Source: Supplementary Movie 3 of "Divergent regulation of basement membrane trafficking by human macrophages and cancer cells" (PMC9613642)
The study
The authors place human or mouse macrophages, or human cancer cells, on sheets of rat mesentery stripped of their own cells. Each sheet has a basement membrane on both faces with interstitial matrix between them. They study how cells interact with these layers.

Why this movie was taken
It is part of the first description of human macrophages on this tissue. Monocyte-derived macrophages labelled with CFSE (green) were plated on the apical basement membrane, pre-labelled with fluorescent anti-laminin antibody (red), with Fc receptors blocked. No inhibitor or polarising stimulus is mentioned. After 48 h of culture they were filmed live by spinning disc confocal. This single 3D reconstruction shows the interstitium-facing side of the apical membrane, the side opposite to where cells were plated. Stacks were taken every 10 min for 160 min; playback is 6 frames/s. The file has more distinct frames than that implies, so the series may repeat. No clock is printed. The bar at the lower right edge is 20 µm. The text does not explain the white circle.

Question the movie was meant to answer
What do the macrophages and the basement membrane do over this period, seen from the interstitial side?

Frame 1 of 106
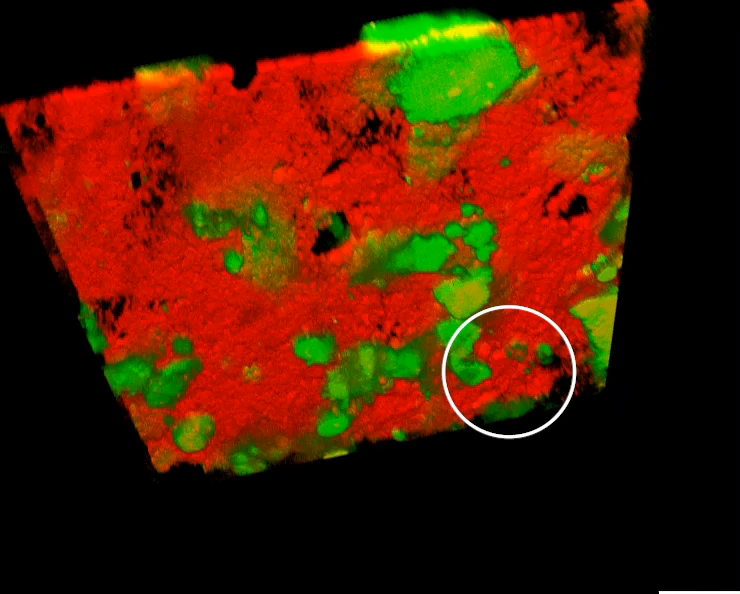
The basement membrane here is a thin sheet of laminin and collagen IV networks, normally a barrier with pores far too small for a cell body. The mesentery's own cells have been removed, so only the plated human macrophages are left to act on it. Macrophages could cross by cutting the sheet with proteases, by pushing it open with actin-driven protrusions, or by using existing gaps. Blocking Fc receptors limits the chance that they simply engulf the antibody label as an opsonised target. The view from the interstitium tests which cells get through and whether the laminin changes around them.

After 48 h the barrier is already breached in places. The laminin is mostly continuous but broken by clusters of small gaps and a few larger holes, and a CFSE-labelled macrophage sits within one central hole. Many macrophages show sharp-edged, bright lobes on this face, so parts of them have probably crossed. Others give only a diffuse mixed signal and probably still lie behind or within the laminin, though rendering transparency could contribute. Inside the circle, lobed cell parts lie beside rounded laminin bumps and a ragged gap. One frame cannot show whether macrophages made these openings or found them, since stripping or uneven antibody labelling could also leave gaps.

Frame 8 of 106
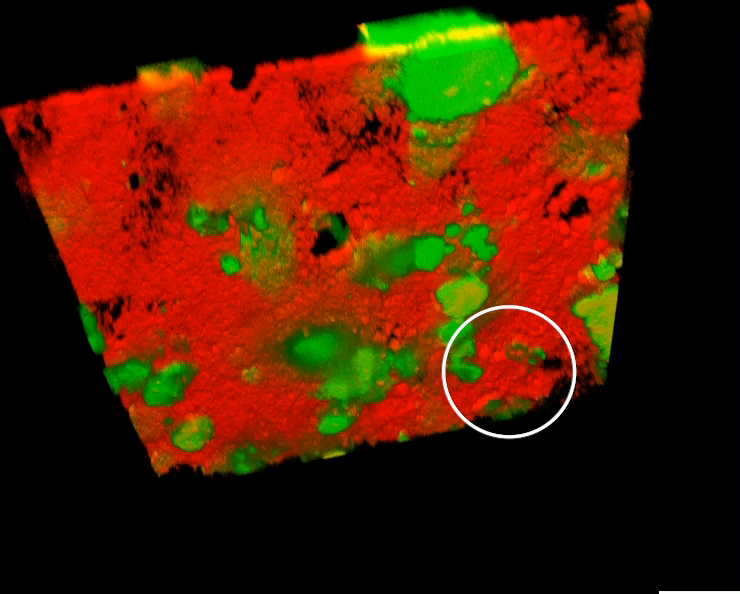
The macrophages are remodelling the parts of themselves exposed on the interstitial face, while the breaches stay put. Below the central hole, a compact, sharp-edged lobe has become a broader, soft-edged mound, with the laminin signal around it weakened. That cell is probably shifting volume into this spot and pressing on or into the sheet, by actomyosin contraction or actin-driven protrusion. A single change like this could also be a rounded, thicker cell adding blur through the laminin.

Nearby lobes change the opposite way: several are smaller, including those at the left and lower edge of the circle, and laminin shows where they were. These cell parts have probably withdrawn or slid under the sheet, so crossing looks partial and reversible rather than one-way.

The central hole and the clusters of small gaps keep nearly the same outlines, so no clear new breach has opened. Cell shape is changing faster than the laminin, and proteolysis is not shown.

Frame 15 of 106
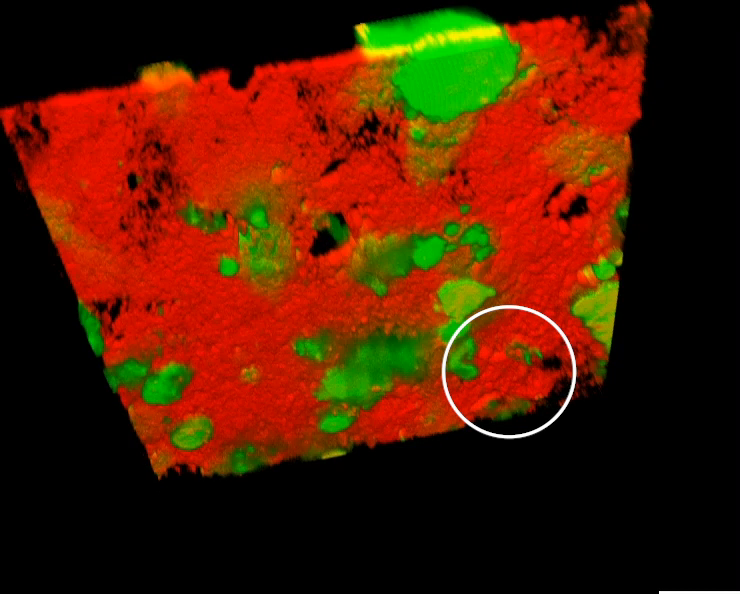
A macrophage is redistributing its volume along the membrane, so laminin returns on one side while it is hidden on the other. The soft-edged mound below the central hole is gone; a small, sharp-edged lobe remains near its outer edge, and the broad, diffuse CFSE signal now extends further toward the circle. The cell body has probably moved or flowed that way, mostly behind the sheet, driven by actin and myosin, although a neighbouring cell arriving as this one withdrew would look similar.

Continuous laminin now fills most of the mound's former site, back to its starting intensity. Its earlier weakening was therefore probably temporary masking or local deflection by the cell, rather than lasting proteolytic loss, since new laminin is unlikely to be laid down and labelled this quickly. On the other side, the spreading CFSE covers a small cluster of gaps that had been open beside the cell, and the laminin signal there drops to about a third. A cell can thus hide both laminin and the openings in it.

Elsewhere, the leftmost lobe beyond the central hole shrinks by nearly half while its neighbour rounds up slightly larger, and the cell at the circle's edge changes only slightly. The central hole and the cell part within it barely change, so the established breach is stable and no new one is evident.

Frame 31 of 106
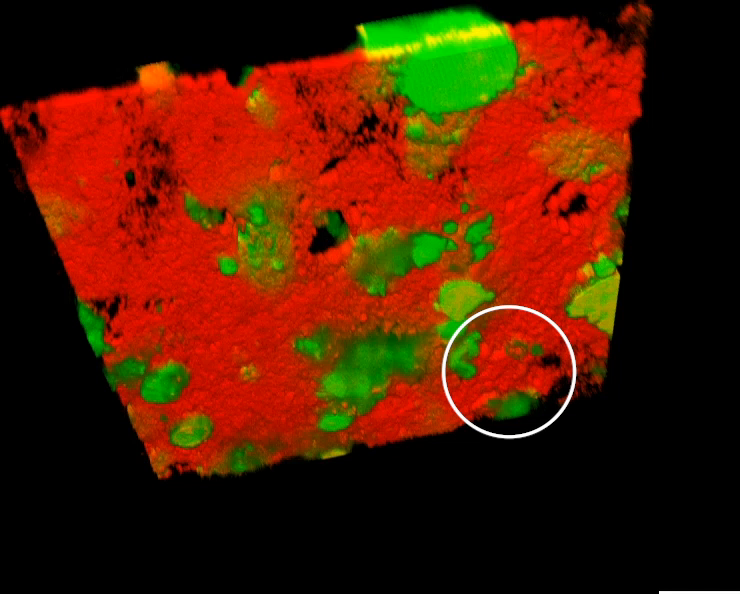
Macrophages are again extending at the membrane, in at least two places. In the circle, the cell part at the lower margin, beside the ragged gap, swells from a thin patch mixed with laminin into a distinct, rounded CFSE lobe. It had shrunk earlier, so this regrowth supports reversible probing: actin-driven protrusion or contraction-driven flow is probably pushing cytoplasm back through or against a weak spot.

Near the notch in the far edge of the sheet, CFSE was limited to a speck, then a mixed patch appears abruptly and CFSE shows within the notch itself. A macrophage has probably crawled up behind the laminin and pressed a small part into it. Its mostly mixed signal argues against full crossing.

The small lobes to the right of the central hole become more angular and partly join, as expected of active protrusions. The central hole and gap clusters keep their outlines, so this activity has not visibly widened them.

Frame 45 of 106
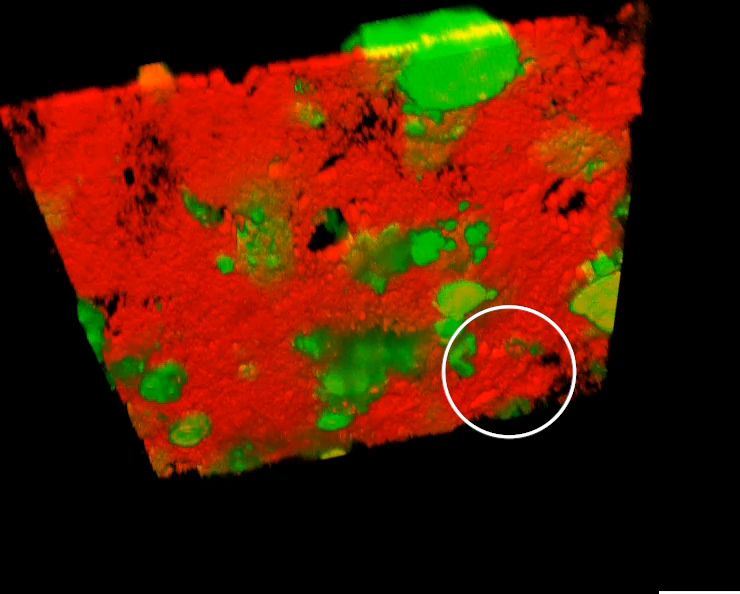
A macrophage is travelling along the basement membrane, apparently on its hidden, plated side. The mixed CFSE patch near the notch shifts in two steps along the far edge to the margin of a gap cluster, while CFSE leaves the notch. For part of this time CFSE projects beyond the sheet's edge, probably the cell body behind it. Small, sharper lobes now show at the new site, so the cell may be probing weak laminin there. Continuous laminin remains along its path, which favours crawling by actin protrusion and adhesion turnover over lasting digestion, though subtle proteolysis would be missed.

In the circle, the lobe that had swollen beside the ragged gap shrinks to a thin, mixed patch, strengthening the case for reversible probing. The large macrophage at the far edge, or a neighbour behind it, extends toward the travelling cell. The central hole and gap clusters remain essentially unchanged, so motility again outpaces any visible laminin remodelling.

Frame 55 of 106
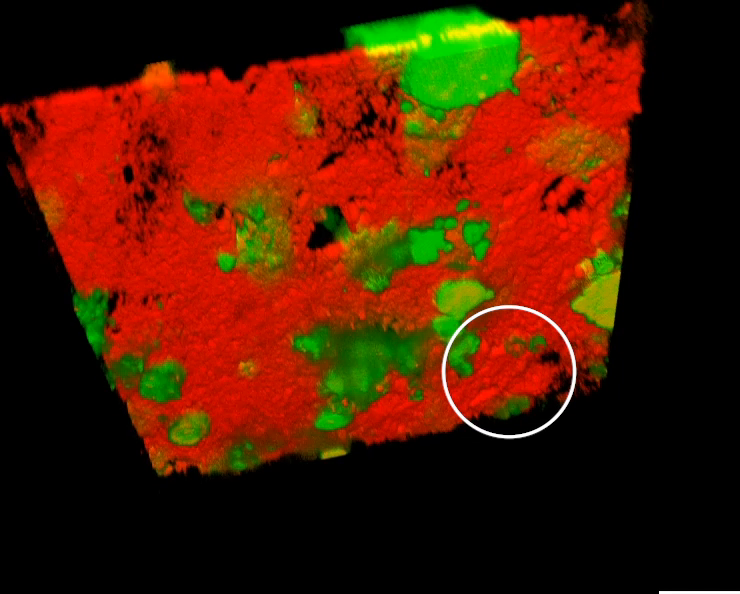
Macrophages are extending new parts at weak points in the basement membrane, and one withdrawing part exposes an opening. In the circle, a CFSE speck beside the ragged gap grows in two steps into a small curved lobe, while the gap keeps its outline. Actin-driven protrusion through or around existing weak laminin is the likely cause, with no widening of the gap needed. A small lobe also appears beside the large, diffuse macrophage near the circle, suggesting that this mostly hidden cell is testing another spot.

Left of the central hole, a macrophage lobe shortens and a small dark gap shows where its tip lay. The cell may have made this gap by pushing or proteolysis, or merely plugged an older one. It qualifies the earlier picture of fully restored laminin after withdrawal.

The travelling cell's patch enlarges, then narrows near the gap cluster, so its probing also appears transient. The central hole remains stable.

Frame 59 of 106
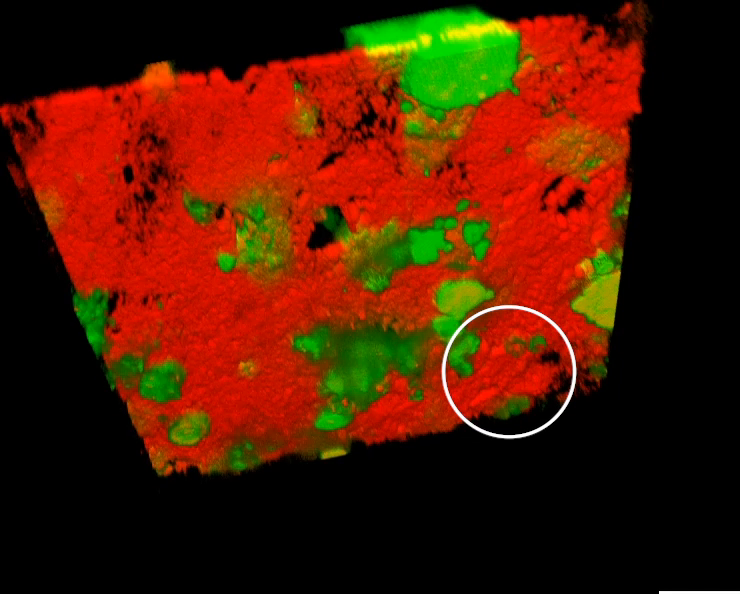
The macrophages and the basement membrane show no visible change here. The curved lobe beside the ragged gap in the circle, the small gap exposed left of the central hole, and the travelling cell's narrowed patch all keep the same form. The match extends to fine CFSE and laminin texture, which is closer than I would expect from living, probing cells imaged 10 min apart, so these frames probably repeat a single stack. The stillness therefore cannot be read as a pause in motility, nor as new evidence that the exposed gap is stable. Whether that gap closes, widens or is plugged again, and whether the curved lobe withdraws like its neighbour, remains open.

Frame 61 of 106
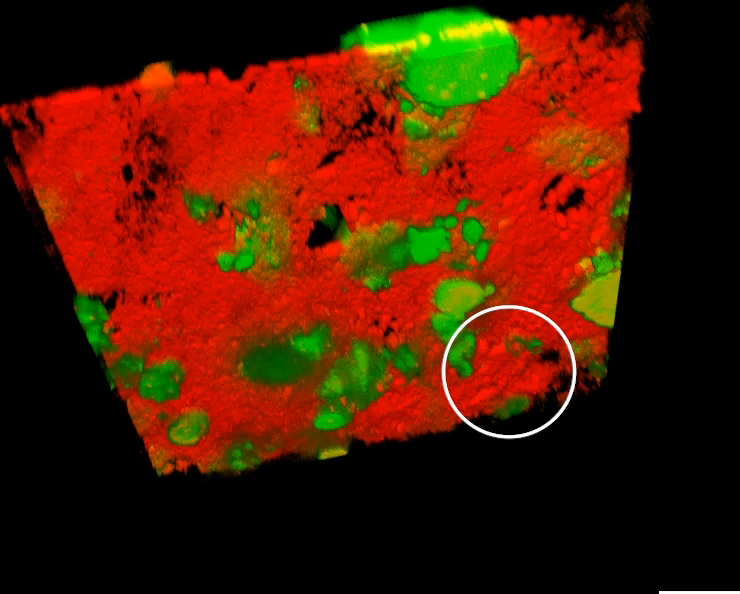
A macrophage near the circle abruptly shifts its bulk away from it, uncovering weak laminin behind. Its broad CFSE signal retreats from the side facing the circle, while a smooth, dim oval appears beyond the sharp lobe at its opposite end, largely over the place where the first mound stood. That lobe barely moves, so the cell body probably slid back past an anchored protrusion, mostly behind the sheet, by actomyosin contraction. A second cell emerging from an overlapping pair would look similar, especially as a mixed CFSE patch stays behind.

Laminin returns over much of the vacated area but is weakened over the oval, as it was over the mound before it recovered, again suggesting masking or local deflection. At the old margin a cluster of small gaps reappears in the place where one lay before the cell spread over it. The cell therefore covered existing openings rather than making them all during its visit, although it may have enlarged them.

Left of the central hole, a second rounded lobe appears beside the first, probably a new protrusion. The recently exposed gap there remains open, and the central hole is unchanged.

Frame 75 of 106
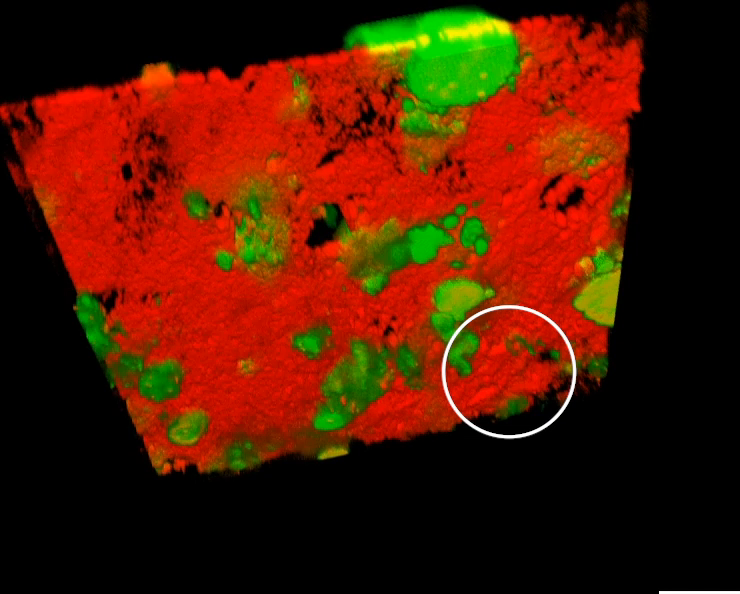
The macrophage near the circle pulls its rounded bulk away from the oval's site within one step, after holding it there at first. The smooth oval vanishes and laminin fills its place with no visible hole. A small mixed CFSE speck is seen again at the oval's outer margin; it lay there before the cell arrived, so it is an older deposit or cell part, not a remnant of this retreat. This second swelling and recovery resembles the first mound at much the same place, supporting masking or local deflection over lasting digestion. The sharp lobe stays put, though smaller, as an anchored protrusion would. The broad CFSE signal does not return toward the circle, so the body probably flattened or moved away from the sheet rather than simply sliding back.

The travelling cell's mixed patch backs off about 5 µm from the gap cluster and then shifts toward the far edge, leaving the gaps there open. Left of the central hole, the second lobe withdraws early while its neighbour stays; the gap there remains open. In the circle, the curved lobe thins, and a CFSE speck fills the ragged gap's far side with a mixed patch just beyond it, probably shifting protrusions that partly plug an existing opening. The central hole and the cluster of small gaps at the cell's old margin persist, so some openings outlast the cells' visits.

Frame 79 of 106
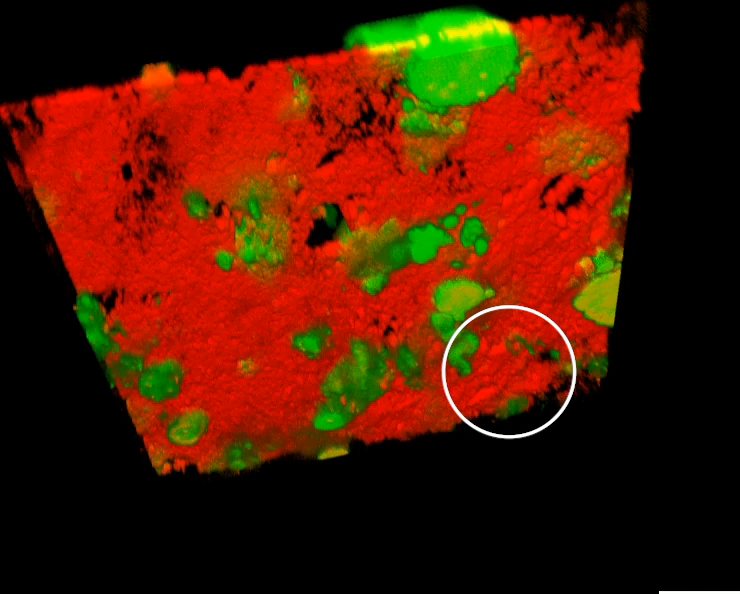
The macrophages and the basement membrane show no visible change here. The sharp lobe left after the macrophage near the circle withdrew, the single lobe beside the open gap left of the central hole, and the thin curved lobe in the circle all match down to fine texture. As before, this is one stack shown repeatedly, since each is held for six or seven frames. The stillness therefore says nothing about whether the cells paused.

It also adds no new evidence that the laminin over the vanished oval stays intact or that the exposed gaps persist. Whether the anchored lobe withdraws after its cell body or serves as a foothold for another push remains open.

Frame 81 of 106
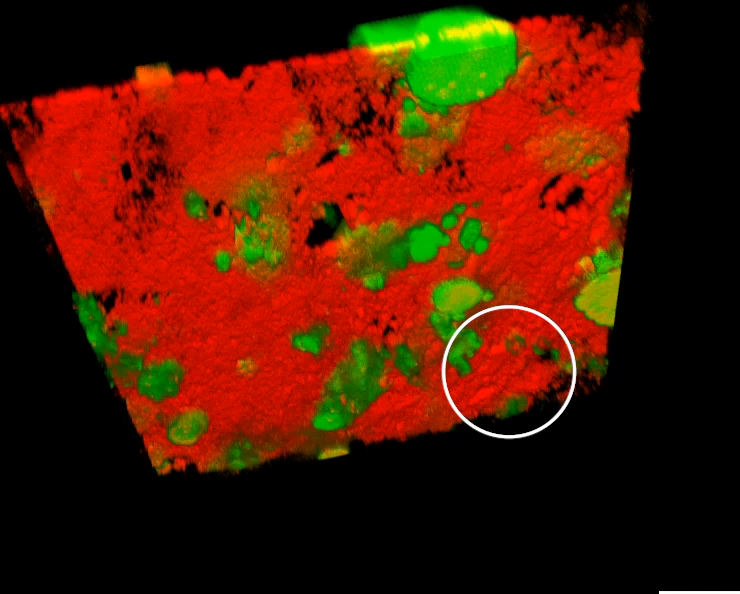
The travelling macrophage has moved further in, away from the far edge and toward the region around the central hole. Its mixed CFSE patch leaves the margin of the gap cluster and reappears about 10 µm away, while a new CFSE speck lies at the end of a narrow slit in the laminin. At one stack per 10 min this is near 1 µm/min, plausible for actin-driven crawling. The body probably stays behind the sheet and pushes a small protrusion into the slit, though a neighbouring cell could supply the speck. The slit predates its arrival and does not visibly widen, and laminin covers the vacated spot, so the cell seems to test existing weak points.

In the circle, the thinned curved lobe breaks up, leaving the faint ring that has long lain beside it and small CFSE parts on both sides of the ragged gap. That protrusion is probably withdrawing while others still plug the gap's ends. The lobe at the circle's edge becomes more ragged. The main lobe right of the central hole rounds up its pointed tip, as ongoing protrusion and contraction would. The central hole keeps its outline.

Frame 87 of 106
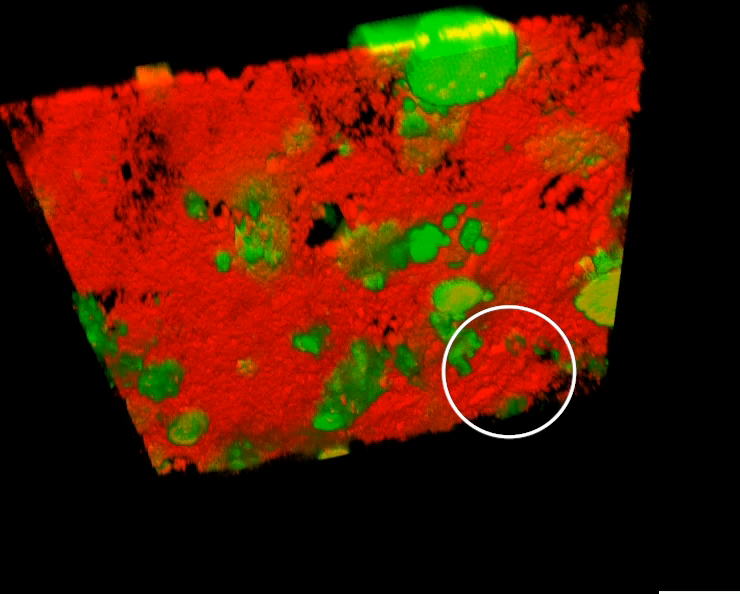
The macrophages and the basement membrane show no visible change here. The CFSE speck at the end of the narrow slit, the mixed patch behind it, the faint ring beside the ragged gap in the circle, and the rounded main lobe right of the central hole all match down to fine laminin texture. This is probably the same stack shown again, so the stillness says nothing about a pause in crawling or probing.

It also gives no second time point for the newest events. Whether the speck in the slit grows into a lobe, as a macrophage pushing through weak laminin would show, or withdraws like most earlier protrusions remains open. So does whether it belongs to the travelling cell, since that cell's path is inferred from steps about 10 min apart, not followed continuously.

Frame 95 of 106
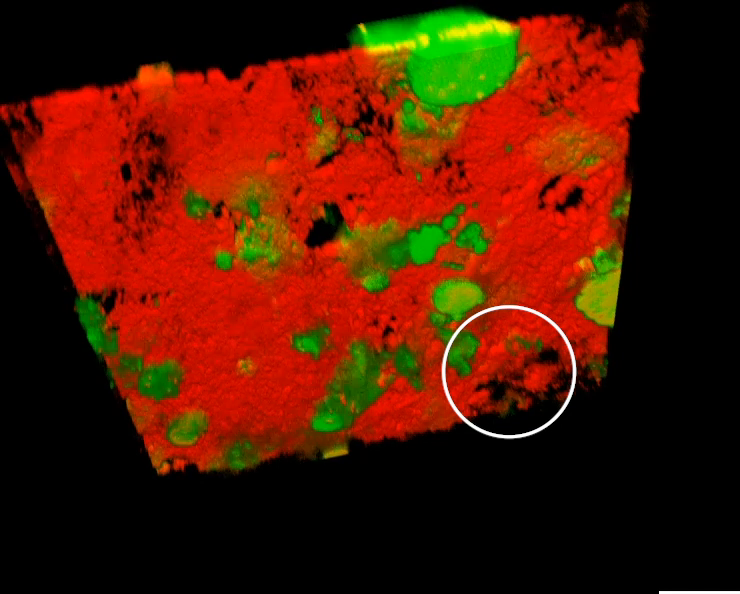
The basement membrane in the circle opens abruptly. Within one step, about 10 min, laminin disappears from a ragged area of very roughly 40 µm² reaching from the old gap back toward the lobed cell, leaving islands of laminin between the dark openings. At the same moment the rounded macrophage lobe at the lower margin collapses to mixed scraps, and the CFSE speck in the far side of the old gap vanishes, so cells pull back from two sides of the breach as it opens. The breach then keeps nearly the same shape in the next stack, unlike the masked patches, and no CFSE fills it, so masking by a cell cannot explain it.

So sudden a loss, followed by a plateau, would fit mechanical rupture, with retracting cells tearing or dragging the sheet. The laminin signal there was as strong as before until this step, so no gradual thinning was visible, although proteolysis of collagen IV or other unlabelled parts could have weakened it, and fast local digestion within the 10 min cannot be excluded. Local displacement of the sheet out of the imaged volume also remains possible. On mesentery in other work, fibroblasts pull the basement membrane and stretch existing gaps (PMC5640679), but neither force nor protease activity is reported here.

The speck in the slit shrinks at once to a trace, leaving the slit open. Later, mixed lobes appear back beside the gap cluster, probably the travelling cell probing there again. The central hole keeps its outline, while the CFSE of the cell part within it fades, through withdrawal or bleaching.

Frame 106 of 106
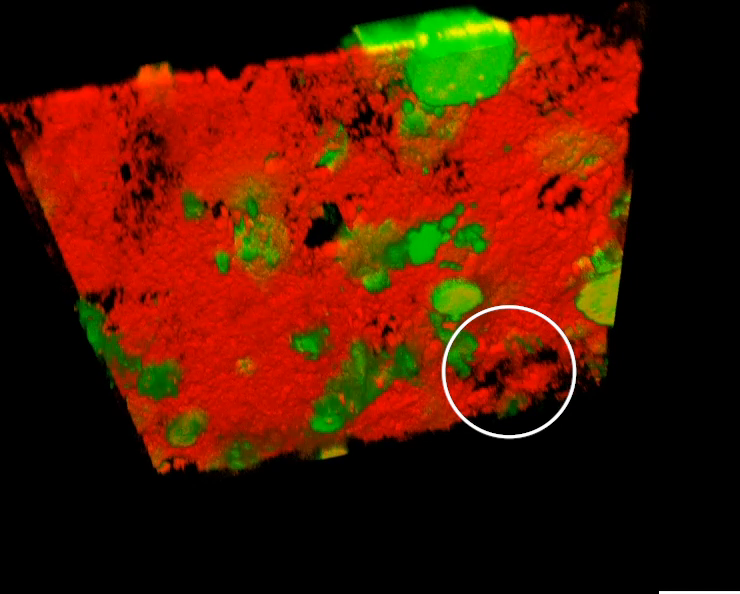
The breach in the circle is still being remodelled, in one further step. Its separate openings join into a more continuous, ragged slit reaching closer to the lobed macrophage, while some laminin reappears along the lower margin. Part of the sheet has therefore probably shifted as well as torn: cells pulling on a loosened, frayed edge would both open and close gaps. Further proteolysis could contribute, but this view cannot separate the two. A small CFSE lobe returns at the lower margin, so a macrophage is again probing beside the opening.

In the same step, the mixed lobes by the gap cluster give way to a brighter, curved lobe where the narrow slit had been left open. The travelling cell has probably pushed back into that weak spot, more strongly than before, though full crossing is not shown. Left of the central hole, the diffuse cell rounds up and its lobe narrows. The central hole itself remains stable.

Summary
Macrophages plated on the far side push parts of themselves through or against weak spots in the laminin sheet, then often withdraw. Times count distinct stacks at 10 min each; the file shows 16, so 0–150 min. At 0 min, the sheet already has gaps, and a cell part occupies a stable central hole. Over about 0–120 min, lobes swell, shrink and shift, probably by actin-driven protrusion and actomyosin contraction. A cell near the circle twice weakens the laminin signal at largely the same place, at about 10 min and 90–100 min; laminin returns both times, which suggests masking or local deflection. Between these, its spread covers a cluster of small gaps that was open at the start and is open again at 90 min. A travelling cell appears to crawl behind the sheet from about 40 min and puts a small protrusion at an existing slit by about 120 min. Between about 120 and 130 min, laminin in the circle is lost within one step, beside an older ragged gap, as cell parts beside it withdraw. By about 150 min, the openings join while laminin returns at one margin, which fits tearing and displacement of the sheet. Proteolysis remains possible, since nothing here tests it.

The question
The movie answers this partly. Macrophages actively probe the membrane and show parts of themselves on the interstitial face, often reversibly (frames 1, 31, 61, 81). I saw no whole cell clearly cross. CFSE fades somewhat overall, so slow dimming of a lobe is weaker evidence of withdrawal than an abrupt change. The membrane keeps most of its openings, including the central hole, but the circled region changes from mostly continuous laminin with a ragged gap (frame 81) to a joined breach (frames 95 and 106). This shows local loss of laminin signal next to macrophages, clearly late in the movie. It does not show whether force, proteases or displacement caused it, or who made the older gaps. The paper's laminin-only reconstruction (Supplementary Movie 1) looks nearly unbroken, which makes cell-made gaps more likely, but it is a different field and not a matched control. In other work, mesentery also has natural patches of low laminin (PMC5640679), and immune cells in zebrafish skin use existing weak spots as well as proteolysis (PMC6581915). One field and one labelled component limit the conclusion.

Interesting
First, the breach opens between two stacks after long probing, with no earlier fall in laminin signal at that place. The sheet may fail mechanically, perhaps after unlabelled parts have weakened, or be digested quickly. I am confident it was sudden at this sampling, unsure of the cause. In a cancer-spheroid model, blocking proteases shrank basement-membrane holes far more than blocking myosin II, and blocking actin polymerisation most of all (PMC9498339), so force should not be assumed. Faster imaging with a collagen IV label, plus protease, actin or myosin inhibitors and cell-free controls, would test this.

Second, small spots of mixed CFSE and laminin signal appear on or within the large macrophage at the far edge (frames 61, 81 and 106). They could be laminin fragments taken up without Fc receptors, or loose fragments on the surface or a rendering overlap. Confidence is low. Optical sections with a lysosome marker, and uptake inhibitors, would distinguish these.

Third, the lobes right of the central hole become rounded and beaded by frame 81, and the outer one more broken up by frame 106. They could be pressure-driven blebs, actin-rich protrusions or cell fragments, and fading CFSE could add to the broken look. Confidence is low to moderate. Live actin and membrane markers, with myosin or Arp2/3 inhibition, would separate them.

